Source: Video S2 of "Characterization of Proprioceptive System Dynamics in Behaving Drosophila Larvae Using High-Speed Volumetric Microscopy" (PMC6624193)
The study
The authors use fast 3D SCAPE microscopy to follow the position, shape and calcium activity of multidendritic neurons, thought to be proprioceptors, in freely crawling Drosophila larvae.

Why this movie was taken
It is the first calcium recording of vpda, a ventral class I neuron repeated in each segment. A second-instar larva (410-Gal4, 20XUAS-IVS-GCaMP6f x2, UAS-CD4-tdTomato) crawls forward in a water-filled channel; posterior is left. Green is GCaMP6f (calcium); red/magenta is tdTomato (static marker used for tracking). Top: for each tracked cell body, the green/red ratio change (ΔR/R0, solid) and distance to the matching neuron in the next posterior segment (dashed, µm). Middle: ventral view and, below it, side view, projected through the full 168 µm depth, so gut autofluorescence may appear. Bottom: 3D positions of tracked neurons, apparently in matching colours. 10 volumes per second; printed clock 0 to 12 s; many file frames are repeats. Scale bar 100 µm.

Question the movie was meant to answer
Does calcium in vpda neurons change during crawling, and if so, how does it relate to the length of their segment?

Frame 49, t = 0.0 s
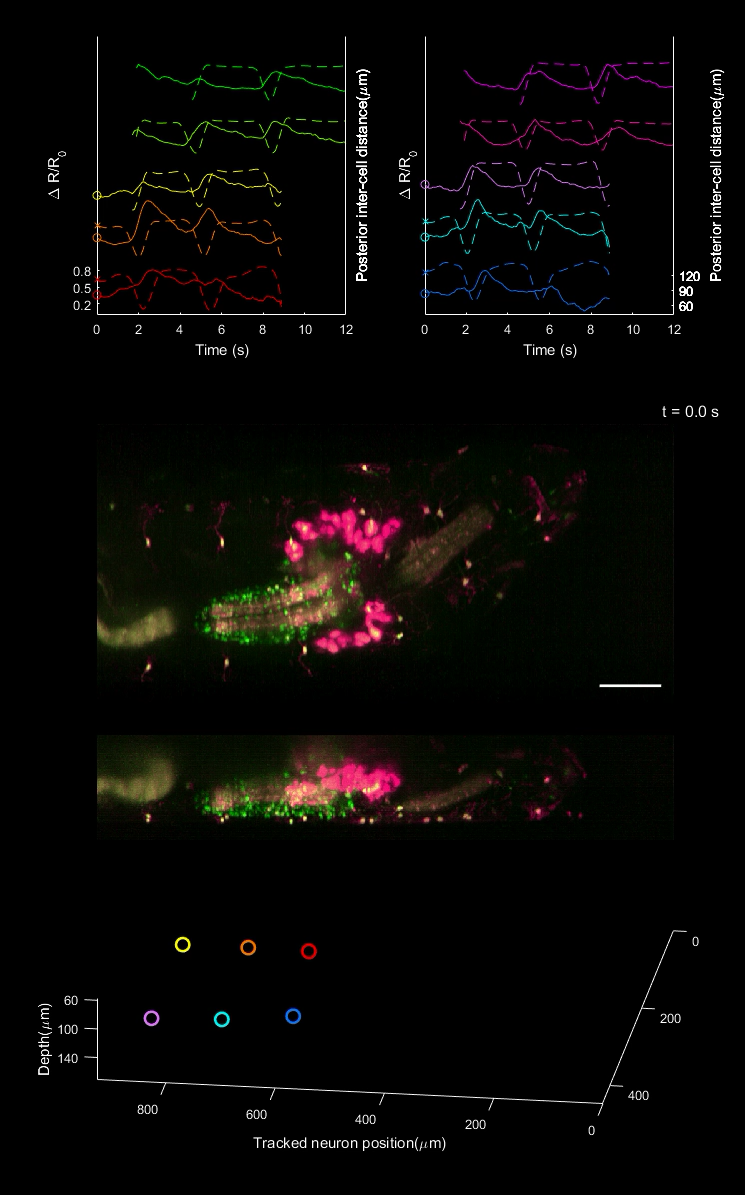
In each segment, the larva carries a left and a right vpda neuron that spreads sensory dendrites beneath the ventral cuticle and sends an axon to the ventral nerve cord. In forward crawling, muscle contraction normally travels from tail to head, so each segment shortens and folds its body wall before being stretched out again. If vpda is a proprioceptor, that deformation should open mechanosensitive channels, and the resulting depolarization should let calcium in. GCaMP6f would then brighten relative to tdTomato, whose steady signal corrects for movement. The distance to the next posterior vpda stands in for segment length.

Three left-right pairs are tracked now, their small somata lying close to the ventral surface in side view, with fine processes reaching toward the body wall. Between them lies the nerve cord, where GCaMP6f-bright somata surround paired neuropil tracts; the large tdTomato-rich cells flanking it are probably salivary gland, and the dimmer tubes are probably autofluorescent gut.

The tracked segments are still extended, the measurable spacings being roughly 105–130 µm, and the ratios are low, so these neurons appear to be between contractions. The pre-drawn traces place their shortest lengths about two seconds ahead, but a single frame cannot yet link that to calcium.

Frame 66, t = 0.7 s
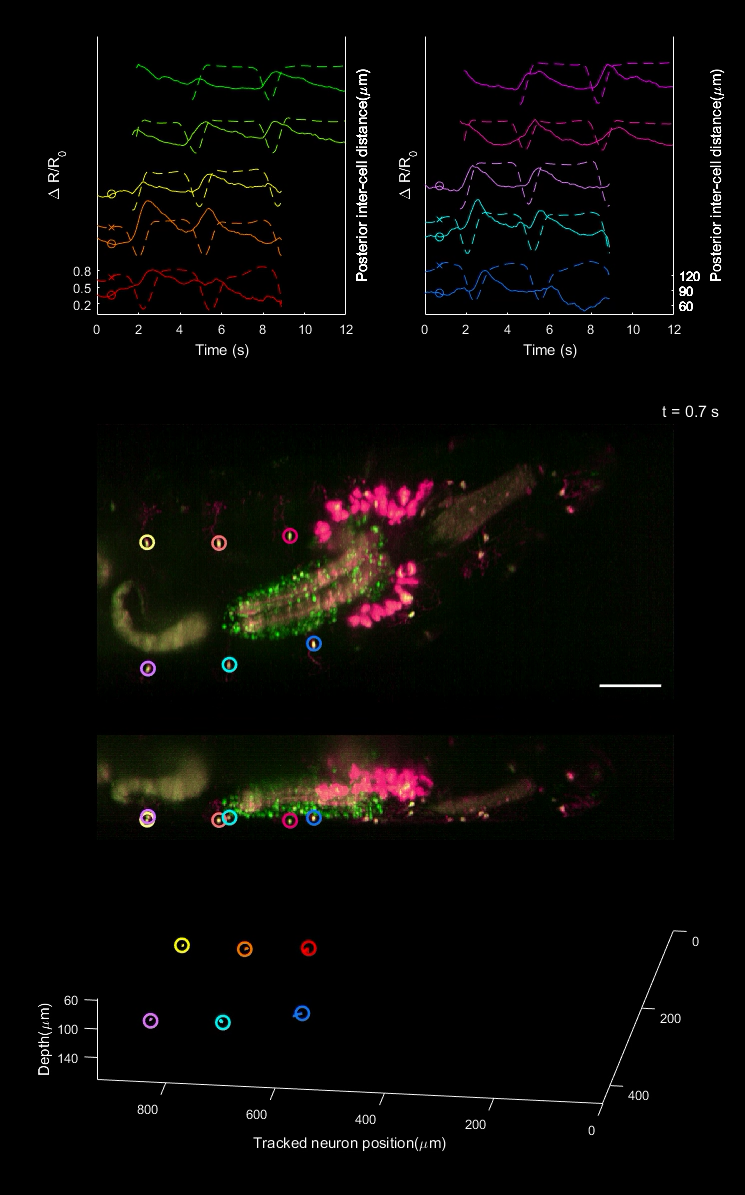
The larva is moving its internal organs forward before these mid-body segments contract. The nerve cord, the presumed salivary glands and the gut slide roughly 30–55 µm headward together, slowly at first and fastest in the last 0.2–0.3 s, and the anterior gut and head tissue advance too. Most vpda somata, anchored to the body wall, hold their positions. This fits the piston phase, in which head and tail move forward together, described in other larval crawling studies (PMC9199175): tail contraction, outside this field, probably drives the organs and fluid forward ahead of the body-wall wave.

The body wall is only slightly affected: the front tracked vpda on each side moves roughly 10 µm ahead of its posterior neighbour, modestly lengthening that spacing. GCaMP6f/tdTomato ratios stay near their starting levels, so neither organ sliding nor this small extension evokes a clear calcium rise. That makes a simple motion artefact less likely, but shortening itself remains untested.

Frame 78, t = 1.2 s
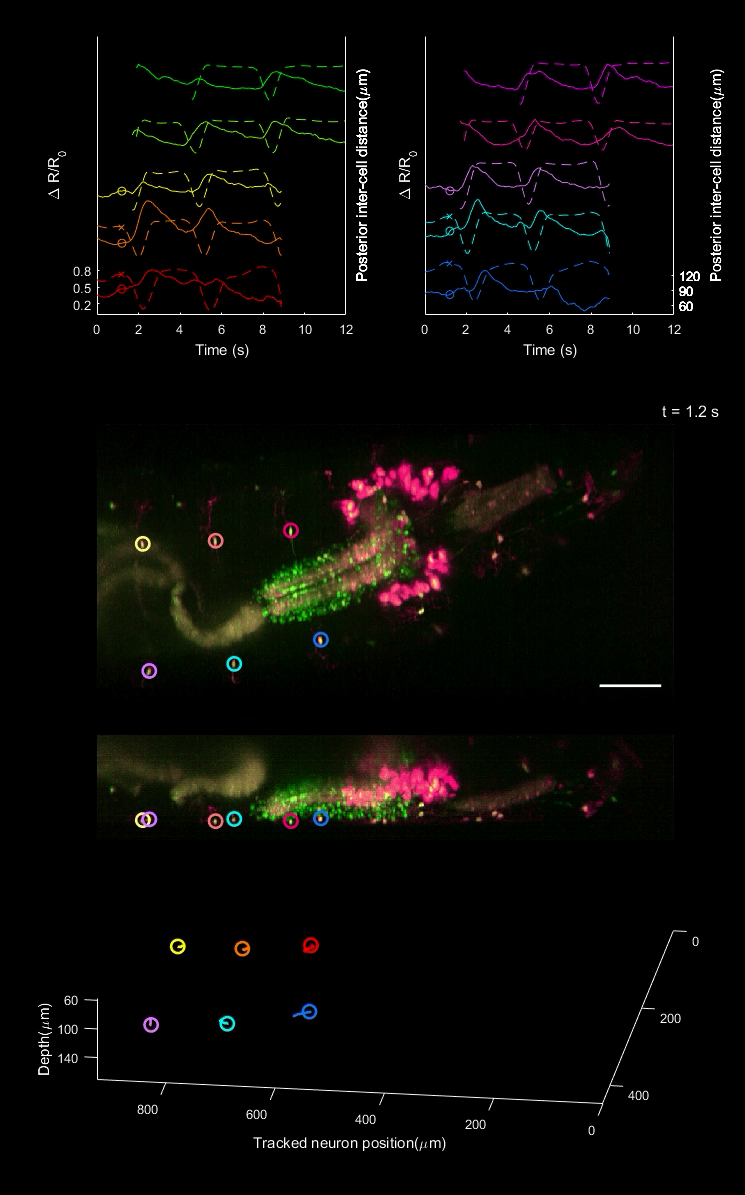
The larva is still in the visceral phase of its stride: organs advance inside a mid-body wall that has not yet contracted. The nerve cord moves about another 50 µm headward, with the presumed salivary glands alongside, and nearly stops at the end. The gut travels farther, roughly 90 µm, straightening its bend and closing the gap behind the cord as more of it enters from the tail side. Contraction behind this field is probably still pushing it.

The vpda somata stay almost fixed. The anterior neighbours separate by only about 5 µm, while the two posterior cells of one row slip slightly tailward, perhaps pulled by segments contracting behind them or by a small bend.

Calcium remains near baseline in most cells. Two neurons rise by about 0.1 before any shortening: the front neuron of that row and the second neuron of the other. Both belong to segments that have just lengthened a little, so slight stretch is possible, but the rises are small and their neighbours do not share them. Large organ displacement still evokes no shared vpda response.

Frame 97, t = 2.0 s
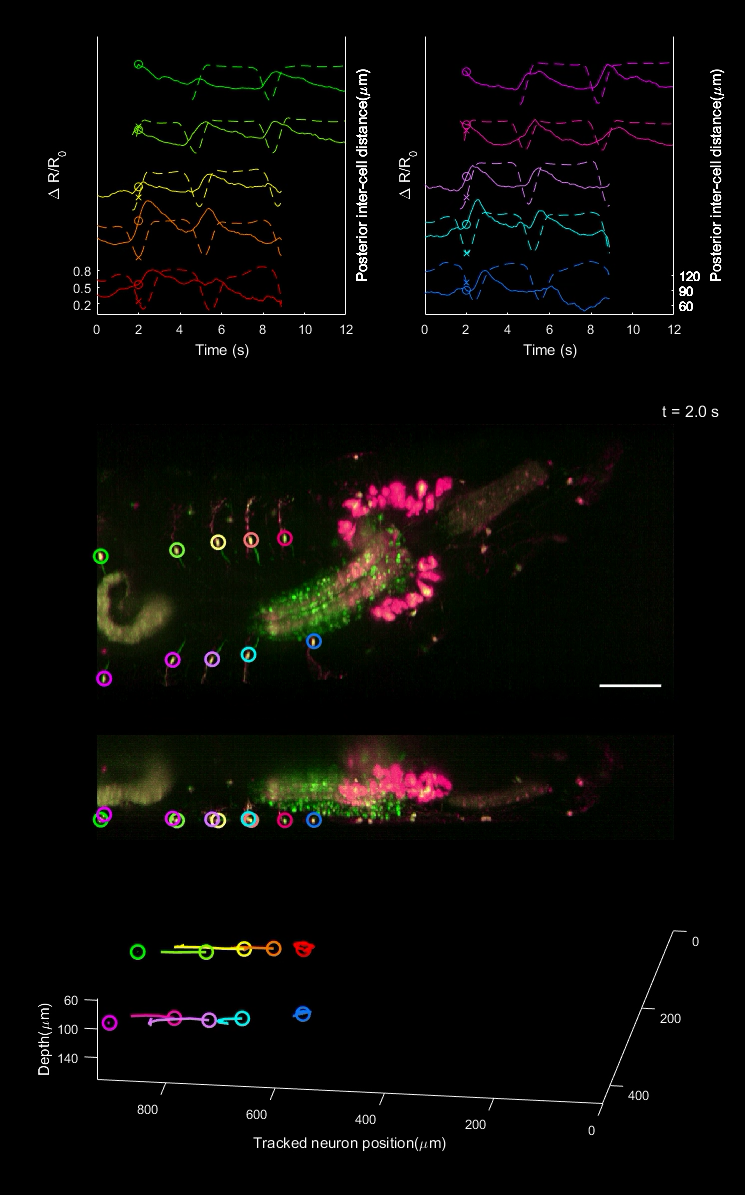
The contraction wave reaches these segments, and vpda calcium starts to rise with it. Before it arrives, the front somata, glands and nerve cord slip together about 20–30 µm tailward, probably because the uncontracted front yields to pull from behind. From about 1.6 s, successive vpda somata are instead pulled headward as their segments shorten. On one side, the front two spacings fall in tail-to-head order, from about 120 to 50–55 µm; on the other side the wave lags slightly, and its front segment is only partly shortened. The rearmost pair now entering is already about 115–125 µm from its anterior neighbours, so segments behind the wave are re-extending.

The middle neuron of the leading side rises by roughly 0.35–0.4 as its segment shortens, and its partner by less. The third neuron of the lagging side gains about 0.25 just after its own shortening, and the front pair changes little. Posterior cells show GCaMP6f-bright axons running toward the cord, consistent with calcium elevation there too. Probably, folding deforms the dendrites and opens mechanosensitive channels, though motor-linked input could also contribute.

The gut recoils about 150 µm tailward, mostly after 1.7 s, while the cord moves far less, perhaps drawn back as the segments behind re-extend.

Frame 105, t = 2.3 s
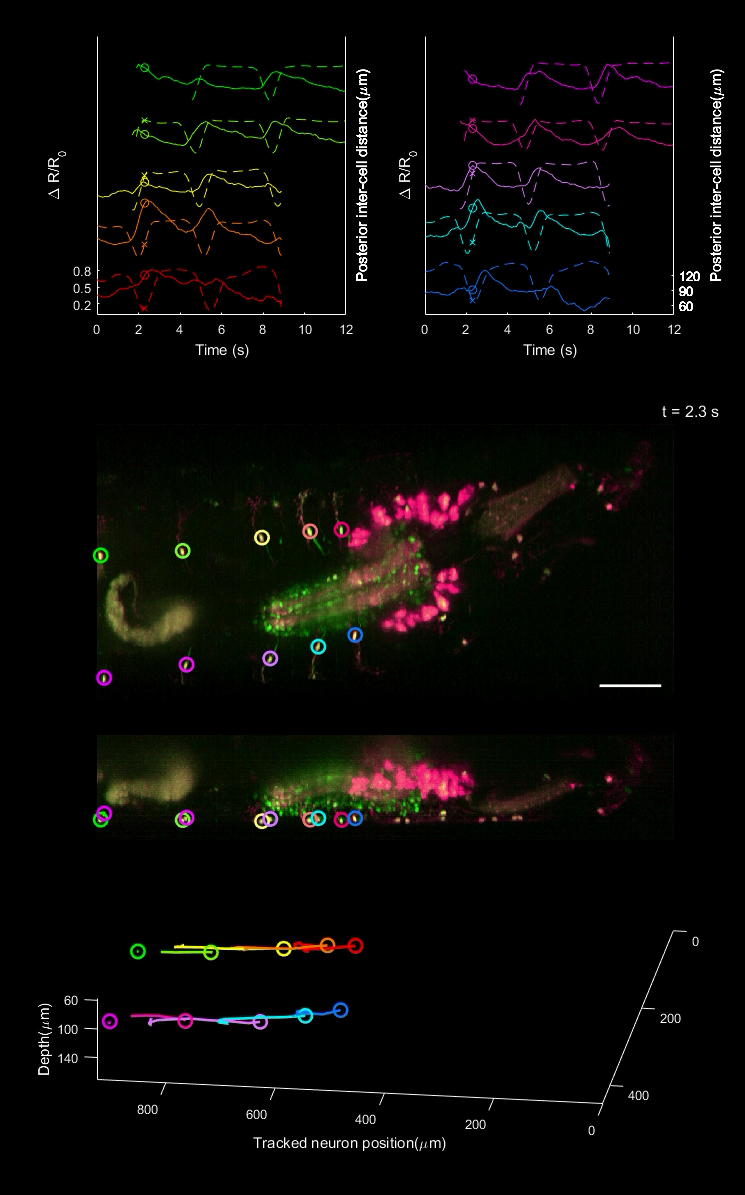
The contraction wave passes forward through the tracked segments, and vpda calcium keeps climbing as the first of them re-extend. The third pair from the rear re-extends from about 65 to 130–135 µm, the fourth from 50–60 to nearly 80 µm. The front segment stays short on the leading side, while on the lagging side it shortens from about 105 to 60 µm, so the sides nearly match.

Ratios in the fourth pair rise by another 0.3 or so on both sides, arguing against a one-cell artefact; the third pair gains 0.1–0.2. The lagging front neuron shows almost no rise despite its large shortening. Calcium therefore trails the length change, probably because GCaMP6f is slow and calcium accumulates, though continued firing or a response to unfolding remains possible. The two rearmost pairs, already extended, are flat or slightly falling, which argues against sustained stretch as the stimulus.

The gut reverses its recoil and moves roughly 35 µm headward; the presumed salivary glands and anterior gut advance similarly as the wave nears the head.

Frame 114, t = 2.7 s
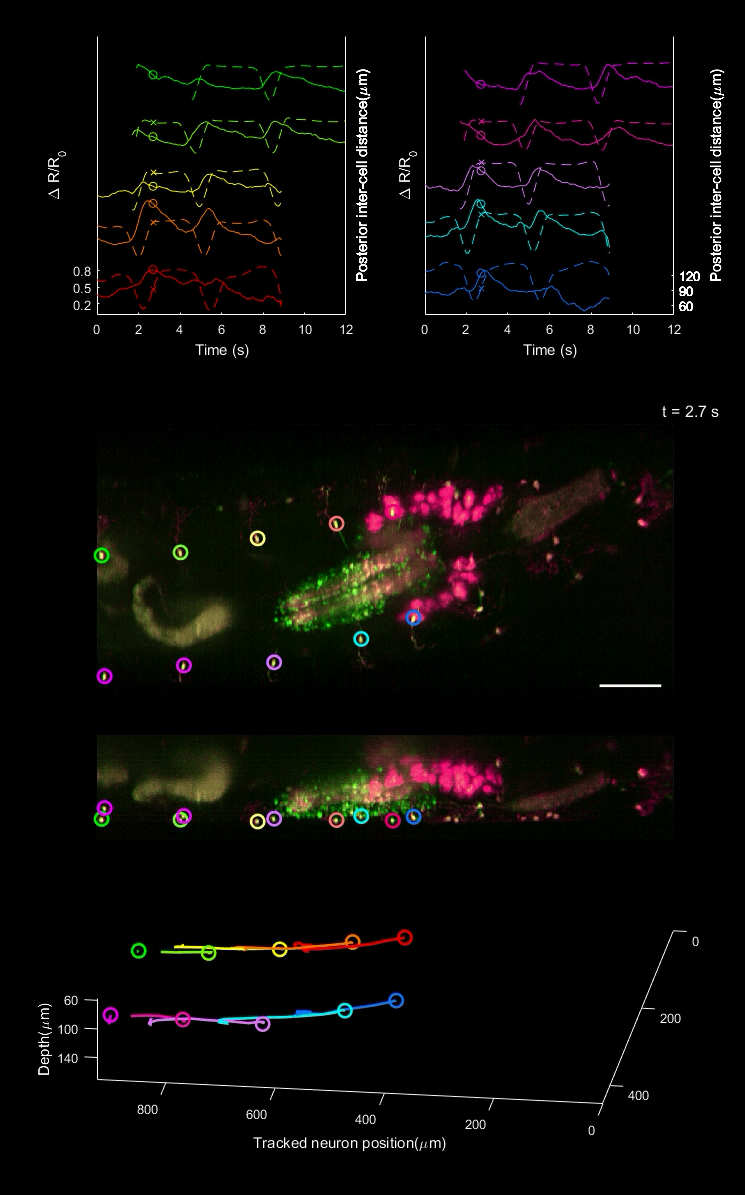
The contraction wave has moved past the tracked segments, and the vpda calcium signal follows it headward with a delay. The third pair back from the head is already re-extended, and its somata barely move. The pair ahead lengthens from about 80 to 125–145 µm and the front pair from 50–60 to about 90 µm, as their somata are carried forward.

The lagging front neuron, which hardly responded while shortening, now gains about 0.3 and its partner about 0.1, so both sides respond. The partner's axon is GCaMP6f-bright toward the cord. The second pair sits near its peak although its segments are long again, and the third pair declines slightly. Slow indicator and calcium kinetics after folding would explain this order, though the front pair's rise during lengthening keeps a response to unfolding possible. The decline at full length again argues against sustained stretch as the stimulus.

The gut and anterior organs slide another 45–65 µm headward and the nerve cord about 25 µm, as the front segments lengthen.

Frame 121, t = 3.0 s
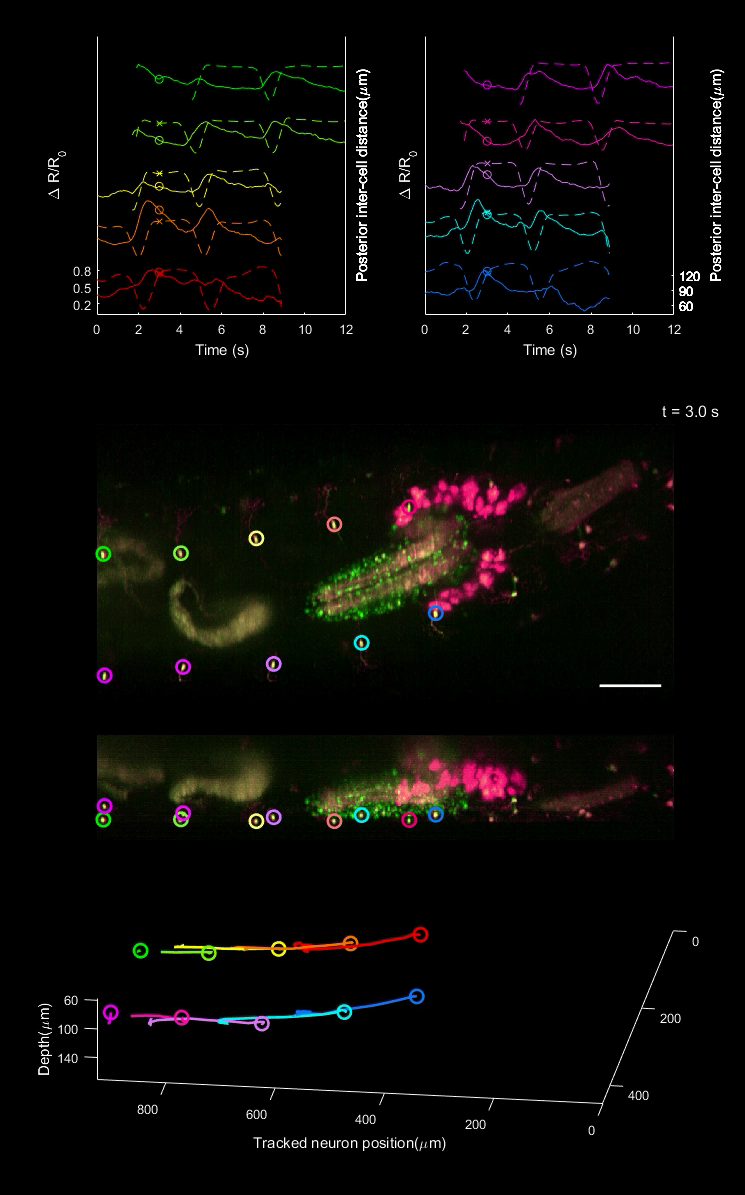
The larva finishes re-extending its front tracked segment, and vpda calcium turns from rising to recovering. The front somata are carried headward, slowing toward the end, while the pair behind stays put. Spacing therefore returns from about 90 to 125–130 µm on both sides, close to its extended length.

The front neurons hold near their GCaMP6f/tdTomato peak through this lengthening, whereas the second pair falls by roughly 0.1–0.2 at full length. The two rearmost pairs also drift down; in the third, one side slips slightly and the other is flat. Across segments, the signal thus behaves as a transient after shortening, not a readout of static length. The front plateau weakens a simple unfolding response without excluding it, since slow calcium clearance and GCaMP6f decay could hold it up.

The nerve cord slides about 50 µm headward and the gut about 65 µm, still moving as the front somata slow. The viscera are probably catching up with the newly advanced body wall.

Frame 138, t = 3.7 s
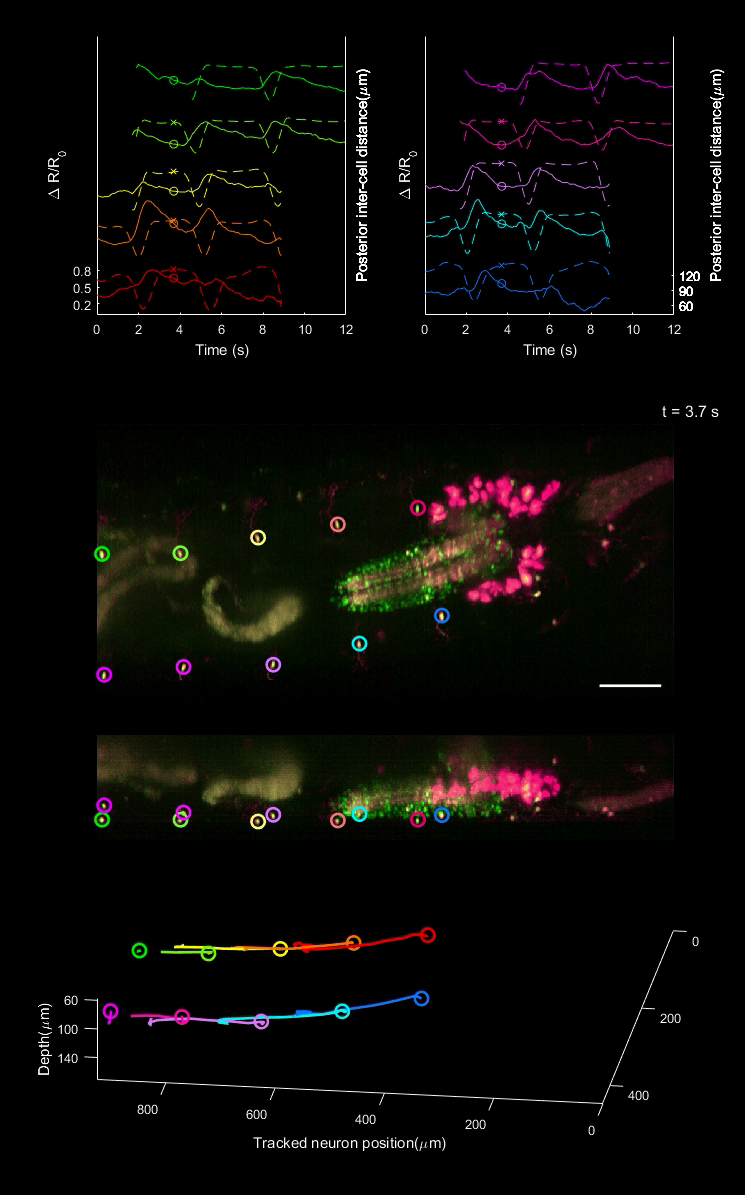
The larva is between contraction waves at these segments, and vpda calcium decays while segment length stays nearly constant. The front somata creep another 10–15 µm headward and settle by about 3.3 s, taking their spacing to roughly 130–140 µm; the other somata barely move. GCaMP6f/tdTomato ratios nevertheless fall on both sides: by about 0.1–0.2 in the front pair, 0.2 in the next, and 0.1–0.2 in the third. The two rearmost pairs fall less, being nearer baseline.

The front neurons decline as their segments finish lengthening, further weakening a response to unfolding and again arguing against sustained stretch. The slow fall probably combines calcium clearance with GCaMP6f decay, possibly with some waning firing.

The viscera keep sliding headward, the cord and the gut each by about 50 µm. After 3.5 s the presumed salivary glands and anterior gut surge forward, while the vpda somata stay put. That resembles the earlier visceral advance and may mark the start of the next stride.

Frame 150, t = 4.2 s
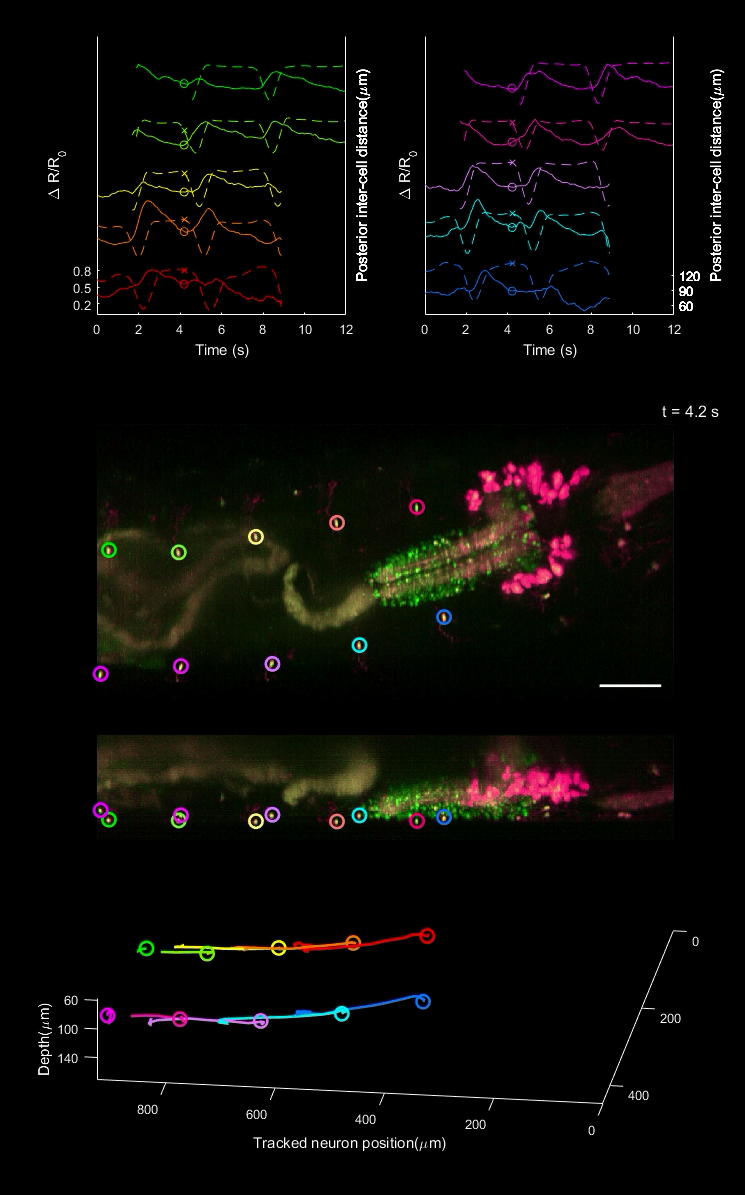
The larva has begun its next stride, as the last note suspected: the viscera surge first, and the new contraction wave then reaches the rear of the tracked region. The nerve cord and presumed salivary glands slide about 50 µm headward. The gut advances about 25 µm by 3.9 s, then shoots forward roughly another 90 µm and closes up behind the cord as more gut enters from behind. Contraction farther back is probably pushing it.

The vpda somata hold nearly still until the last 0.1 s or so. Then the rearmost neuron on the side that led the first wave is pulled roughly 10 µm headward, shortening its spacing to the next neuron; its partner slips slightly tailward, so this side leads again.

Calcium has hardly followed. The front two pairs still lose about 0.05–0.15 at nearly constant length. The neuron whose segment is starting to shorten sits flat at its lowest level, and its opposite partner is up only about 0.05. As before, organ movement evokes no shared vpda response, and any rise should come once folding deepens.

